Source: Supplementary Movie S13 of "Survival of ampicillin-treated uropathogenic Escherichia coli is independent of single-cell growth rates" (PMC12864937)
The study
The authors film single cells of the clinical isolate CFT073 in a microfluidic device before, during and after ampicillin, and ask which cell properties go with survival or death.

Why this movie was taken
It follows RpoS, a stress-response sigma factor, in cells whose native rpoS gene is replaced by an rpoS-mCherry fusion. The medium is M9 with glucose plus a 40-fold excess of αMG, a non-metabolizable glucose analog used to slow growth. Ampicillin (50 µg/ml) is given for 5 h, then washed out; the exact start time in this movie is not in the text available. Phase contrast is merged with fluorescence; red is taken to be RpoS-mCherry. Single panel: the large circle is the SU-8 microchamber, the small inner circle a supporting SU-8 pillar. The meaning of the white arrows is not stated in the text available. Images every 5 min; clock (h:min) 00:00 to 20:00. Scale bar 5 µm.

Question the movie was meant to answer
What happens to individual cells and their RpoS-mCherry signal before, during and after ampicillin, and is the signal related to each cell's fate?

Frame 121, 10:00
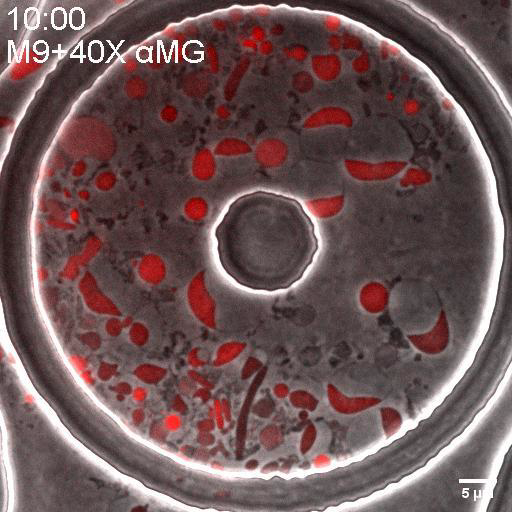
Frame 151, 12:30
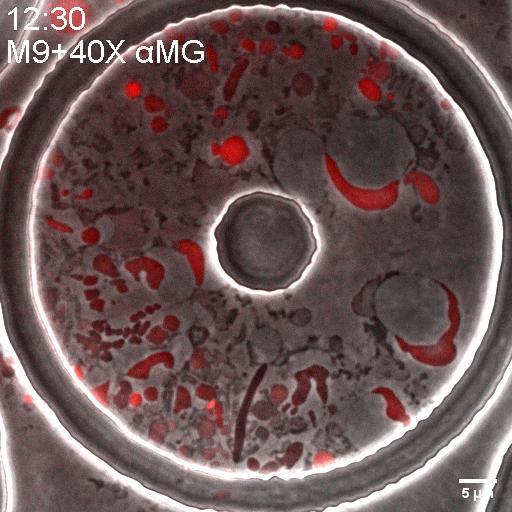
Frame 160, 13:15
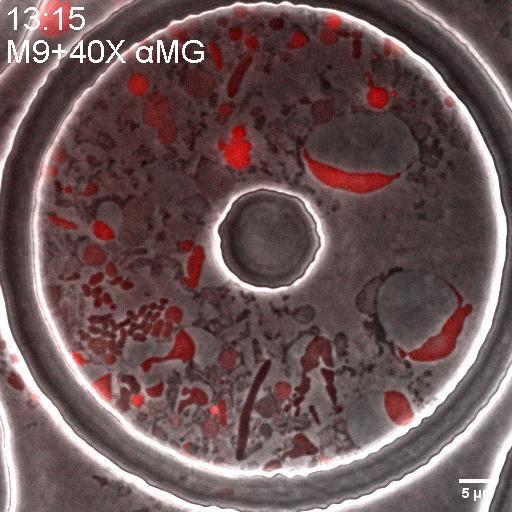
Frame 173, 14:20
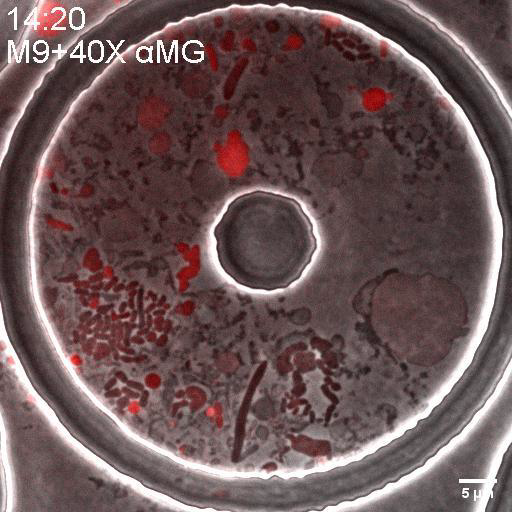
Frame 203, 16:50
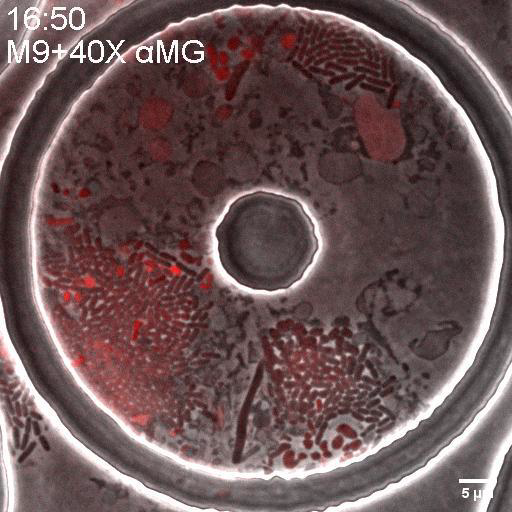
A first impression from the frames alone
Among bodies that reach the lobed stage, the RpoS-brightest fail and the dimmer ones regrow. The notes find no RpoS level that separates fates across all cells. Restricting the comparison to cells that start to lobe gives a different impression. Three conspicuously RpoS-mCherry-bright lobed bodies fail to found a clear rod colony. The one above the pillar is many-lobed at 12:30-13:40, swollen by 14:50-15:25 and gone later. The one near the upper-right wall is compact at 13:15-14:50 and a pale swollen bag by 15:25. The one left of the pillar has a faint red cloud beside it at 15:25. Lobed bodies in the lower-left colony and below the pillar are dimmer and break into multiplying cells. Inference: RpoS level, or the slow growth it reports, may matter at the step from lobing to completed separation rather than for surviving the drug. Caveats: few cells, compact bodies look brighter because they are thicker, and regrowth itself dilutes RpoS.

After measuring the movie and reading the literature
Bright lobed cells fail; brightness rises late
In one chamber after ampicillin washout, 14 misshapen E. coli bodies that failed were on average brighter in a stress-protein signal when they began to lobe than 6 that regrew, but 6 of the 14 overlapped the regrowers, no difference was detected half an hour after washout, and in the only sister pair followed (1 of 1) the difference appeared after the fragments separated, so brightness may mark failure rather than cause it.

What could not be tested comes first: there is no constitutive second colour, no blind scoring and no rpoS mutant movie, so neither thickness nor cause can be settled here.

After ampicillin washout many cells in this chamber are large, wall-damaged bodies. Some put out lobes and break into rods; others lobe, swell and burst. The reader noticed three bright RpoS-mCherry lobed bodies that fail. Two of three clearly do. The third loses its middle lobe in a burst at frames 185-186, but end lobes remain.

I widened the comparison to 20 bodies that lobed or pinched in S13. At first lobing the 6 that regrew were dimmer than the 14 that failed (median 51 against 78, AUC 0.86, p=0.012). The trend stays without the trio (AUC 0.82, p=0.037, though p=0.098 at one setting) and after dividing by phase darkness (AUC 0.90). It is no threshold: 6 of 14 failures lie within the regrowers' range.

Timing weakens the causal reading. With 5 regrowers and 11 failures tracked, no difference was detected half an hour after washout (AUC 0.60, p=0.58), and only a trend at frame 124 (0.76, p=0.11). All 5 regrowers dimmed in that window, but so did 7 of 11 failures. Near the upper-right wall, the bright failing body and the founder of the rod colony are fragments of one body that pinches apart at frames 124-129. Their signals were 59 and 58 at frame 124, and 124 and 58 at frame 144. This is one pair.

In S12 the single founder lineage was also dimmer than 4 bright bodies, but 2 dim lobed bodies vanished too. Other reporters gave no consistent rule: in YFP movie S7 one founder was the brightest body measured, and in ptolC-mCherry movie S15 the two founders differed.

The likeliest explanation, inferred and only about 55%, is that signal follows outcome: growing fragments dilute it, stalled ones keep, make or concentrate it. The supplement reports higher RpoS-mCherry in non-growing cells, and coupling of RpoS to slow growth is published. Dilution alone does not explain the doubling in the bright sister.

The paper compares RpoS before and during ampicillin and describes regrowing and lysing amoeboid cells; I found no post-washout signal by fate, but supplementary pictures were not seen. Uneven partitioning into healthy and nonviable daughters after ampicillin is known, as are left-behind L-form-like bodies that regrow. What remains new is one sister pair with late RpoS divergence.

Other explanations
1. RpoS or the slow-growth state it reports decides whether separation completes: about 15%. For: AUC 0.86 at lobing, one S12 lineage. Against: dim failures, no separation at fixed earlier frames, equal sisters at pinch-off. Not excluded, because the bulk rpoS deletion test did not score the lobing step.
2. Thickness, compaction or optics: about 20%. For: bright bodies are often compact or wide; the bright sister rounds up while it brightens; small fragments lose signal to blur. Against: dividing by phase darkness strengthens the contrast (AUC 0.90), but the proxy is weak.
3. Chance or selection: about 10%. For: n=6 and 14, unblinded, one setting p=0.098 without the trio. Against: same direction at all settings.
Reporter check: S7 and S15 give no consistent dim-founder rule, which hints at something particular to RpoS, but only two founders were checked in each.

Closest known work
Nearest: PMC10090945 (opened, passages): after ampicillin, damaged persisters partition unevenly into healthy and nonviable daughters, with transcription signs of damage, including a UTI isolate. Same: sisters of opposite fate. Left as new: one pair of lobed fragments whose RpoS-mCherry diverges after separation.
PMC12864937 (source, opened): same movie; lower pre-drug RpoS-mCherry in αMG survivors; fragmentation then regrowth or lysis; no signal by fate after washout in the text read.
PMC12074638 (opened, passages): E. coli persisters with RpoS-mCherry, L-form-like fission, left-behind bodies regrow. Differs: RpoS-mCherry low in all observed cells in LB; fusion impaired.
PMC6297224 (opened, passages): RpoS activity anticorrelates with growth; high RpoS before peroxide favours survival. Differs: other stress, opposite direction.
PMC7991099 (opened, passages): L-form deformation, reversion or lysis in a microfluidic device. Differs: no RpoS in the passages read.
PMC11323705 (search result only): RpoS and persistence in natural isolates.

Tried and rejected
Prediction from early RpoS: not found at frames 106, 112, 118 and not significant at 124. General brightening of failing bodies: against, 7 of 11 dimmed. Saturation: excluded for S13 lobed bodies, present in 3 of 4 S12 bright bodies. Lobing time as confound: no correlation with signal (rho -0.12, p=0.60). Phase-darkness normalisation did not remove the contrast at lobing and showed none at frame 106 (AUC 0.53). First measurement run discarded: three seeds off target. A dim-founder rule for any reporter was not supported. Opening S16 was not useful.

